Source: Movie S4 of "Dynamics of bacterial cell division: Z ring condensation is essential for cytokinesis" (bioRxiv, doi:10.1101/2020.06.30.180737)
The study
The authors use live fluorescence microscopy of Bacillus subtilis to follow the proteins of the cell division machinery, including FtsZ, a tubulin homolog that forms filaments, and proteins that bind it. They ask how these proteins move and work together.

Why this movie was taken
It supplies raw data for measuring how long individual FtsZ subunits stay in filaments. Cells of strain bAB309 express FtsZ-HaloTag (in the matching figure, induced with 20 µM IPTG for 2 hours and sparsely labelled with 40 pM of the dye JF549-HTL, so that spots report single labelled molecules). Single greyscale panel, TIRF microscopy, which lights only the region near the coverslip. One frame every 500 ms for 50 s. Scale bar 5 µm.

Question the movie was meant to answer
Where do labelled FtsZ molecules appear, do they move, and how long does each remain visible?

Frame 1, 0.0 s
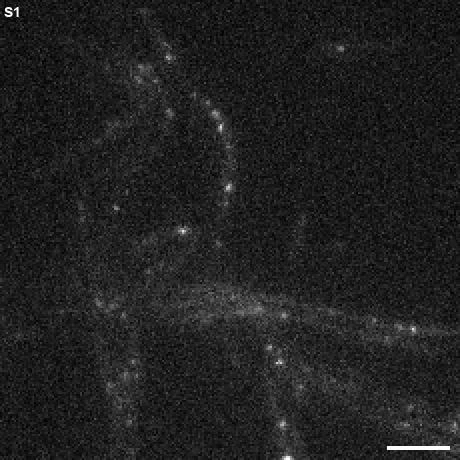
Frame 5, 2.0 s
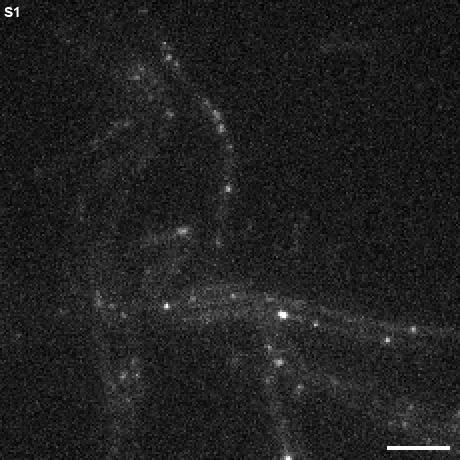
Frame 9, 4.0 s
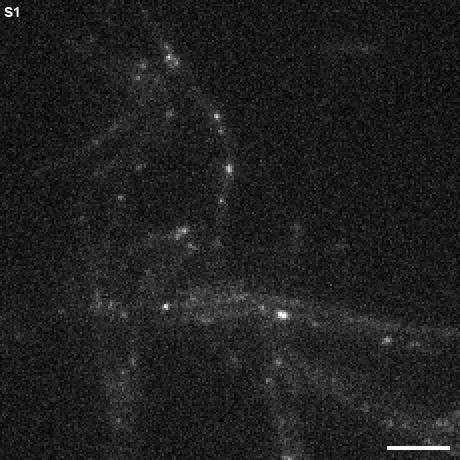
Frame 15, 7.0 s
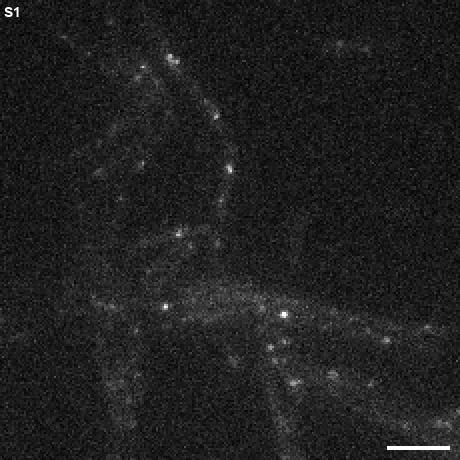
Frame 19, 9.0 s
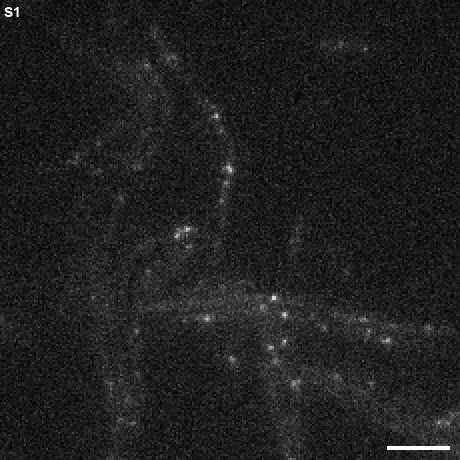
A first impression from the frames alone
FtsZ capture sites fall silent for many seconds and are then used again at the same place. Seen: the topmost site is bright at about 4-8 s, weak or empty at about 12-20 s, and bright again from about 24 to 38 s. The upper bend site is used at about 1-9 s, 16-23 s and 25-31 s. The lower bend site is used at about 2.5-11 s and again from about 22 s. The earlier count found 92 of 248 appearances reusing a site vacated more than 5 s before, against about 33 expected. Inference: a scaffold, probably a Z ring or a ring precursor, outlives its labelled subunits and keeps capturing new ones. The dark gaps are longer than the median visible stay of about 6 s, so the recurrence reports the lifetime of the site, which this movie was not designed to measure.

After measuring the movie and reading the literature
Spots on FtsZ structures vanish, then reappear nearby
In one movie, 41 of 316 single-molecule FtsZ spots appeared within about 160 nm of a place left empty for at least 5 s, about twice the number expected by chance, as would follow if FtsZ clusters stay put while their subunits are replaced; dye blinking is not ruled out.

What could not be tested comes first: this movie has no ring marker and no fixed JF549 control, so neither a lasting scaffold nor arrival of a new molecule is shown directly.

FtsZ filaments in Bacillus subtilis treadmill: subunits join one end, stay still and leave the other. With few subunits labelled, a spot lasts as long as its subunit stays. The reader saw places go dark and light up again and proposed long-lived capture sites.

Reuse is there, but smaller and less tidy. One of three named sites is clean: the lower bend is bright at 2.5-11.5 s, at baseline for about 10 s, then bright at 22-27 s within 65 nm. The upper site has two real gaps, but the stated one at 23-25 s is not dark. The topmost is a region up to 0.9 um wide with several positions. Across the field, 41 of 316 appearances fall within 160 nm of a place empty for at least 5 s, against 20.1 when spots are slid along their cells (max 29 of 200); for bright events 13 of 137 against 5.7, where the best shuffle ties. A looser null gave about sixfold and overstates it. Dim continuous synthetic spots often produced false gaps.

The likeliest cause (0.6) is ordinary turnover: an FtsZ cluster outlives its labelled subunit and unlabelled subunits fill the dark time. Returns 240-400 nm away, too far for one fixed molecule, are mildly in excess (69 vs 50.0, max 67), and in the dense FtsZ movie 55% of maxima have a maximum at the same place 20 s later. With the same dye, lifetime follows treadmilling speed, from 3.9 to 16.5 s, so disappearance is mostly FtsZ leaving.

Measurements against: most of the excess lies within 2 px, where a blinking molecule would also return; a same-molecule share of 0.13-0.95 fits 24 dark returns. Simultaneous neighbours show no excess at 3-6 px (14 vs 13.9), though the detector resolves 0 of 30 pairs at 3-5 px. In Movie S2, EzrA, SepF and ZapA recur, but not preferentially at rings: 23/117 inside, 20/93 outside. 'Z ring' and 'capture site' are therefore unproven labels.

The source paper already displays the behaviour: Fig 2B kymographs show repeated FtsZ episodes at one place, Fig 1B likewise for EzrA and ZapA, and Methods keep up to two events per trace. Figs 2, 3 and S1 plot visible lifetimes, not gaps. The nearest separate work reports dynamic immobile filaments in nascent rings. What remains new is one chance-corrected count in one movie, so I score it low.

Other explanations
1. Long dark state of a molecule that stays bound. Main cause 0.15, contributor about 0.45. For: excess is strongest within 2 px (61 late pairs vs 23.2) and weak at 3-5 px (69 vs 50.0); mixture share up to 0.95; related PA-JF549 blinks on lipid bilayers. Against: T111A/MciZ lifetimes, S1D; neither excludes occasional dark states.
2. Chance crowding along narrow cells. It accounts for about half of the raw count (20 of 41); as full explanation 0.15, because the observed number exceeds all 200 shuffles for all events but only ties the maximum for bright ones.
3. Threshold dropouts of dim continuous molecules. Shown to occur; main cause 0.1; 24 of 32 near returns have dark gaps, but only 9 of those are bright on both sides.
4. Hot pixels. Real in S2 (0.12 px displacement, width 0.35 px), not here (sigma about 2 px).
5. Drift or sub-pixel locking: excluded.

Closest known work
Nearest: the source preprint (opened). Same: sparse FtsZ-HaloTag/JF549, 8.1 s lifetime (N 1897, Table S4), repeated episodes at one place displayed in Fig 2B. Left as new here: only the count of reuse against a chance null in one movie.
PMC8079713 (opened in passages): nascent B. subtilis Z rings have 35% immobile filaments, with lifetimes similar to treadmilling ones; filaments, not sparse subunits.
PMC3439403 (opened in passages): bead-like, dynamic Z rings (beads about 200 nm, measured in S. aureus), with FRAP work cited for continual exchange; no single-molecule reuse.
PMC7536177 (opened in passages): blinking, including PA-JF549, mimics clusters; supports rival 1, different dye variant and illumination.
PMC10994842 (opened, keywords only): cites the published version of the source paper.
Not openable: PMC8085161 (published version), PMC516820 (Z-ring FRAP), PMC5485650 (identity not checked).

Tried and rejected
- First (scatter) null: kept but downgraded; the midline-preserving slide null cuts the excess from about 6-fold to 2-fold.
- Displacement test as proof of new molecules: withdrawn; chance coincidences could produce it.
- Simultaneous-pair test: uninformative, 0 of 30 synthetic pairs resolved at 3, 4 or 5 px.
- Amplitude matching: rho 0.43 under 2 px, 0.30 at 3-8 px; indecisive.
- Ring enrichment in S2: apparent for EzrA (18/44 vs 3/16), gone after width filtering (14/53 vs 7/35).
- First S2 counts: contaminated by hot pixels.
- Qualitative match between S1 persistence and S4 gaps: not a fit; S1 drifts about 1.3 px over the movie.
- Literature: 8 searches; none returned a paper reporting dark-gap statistics for FtsZ sites.

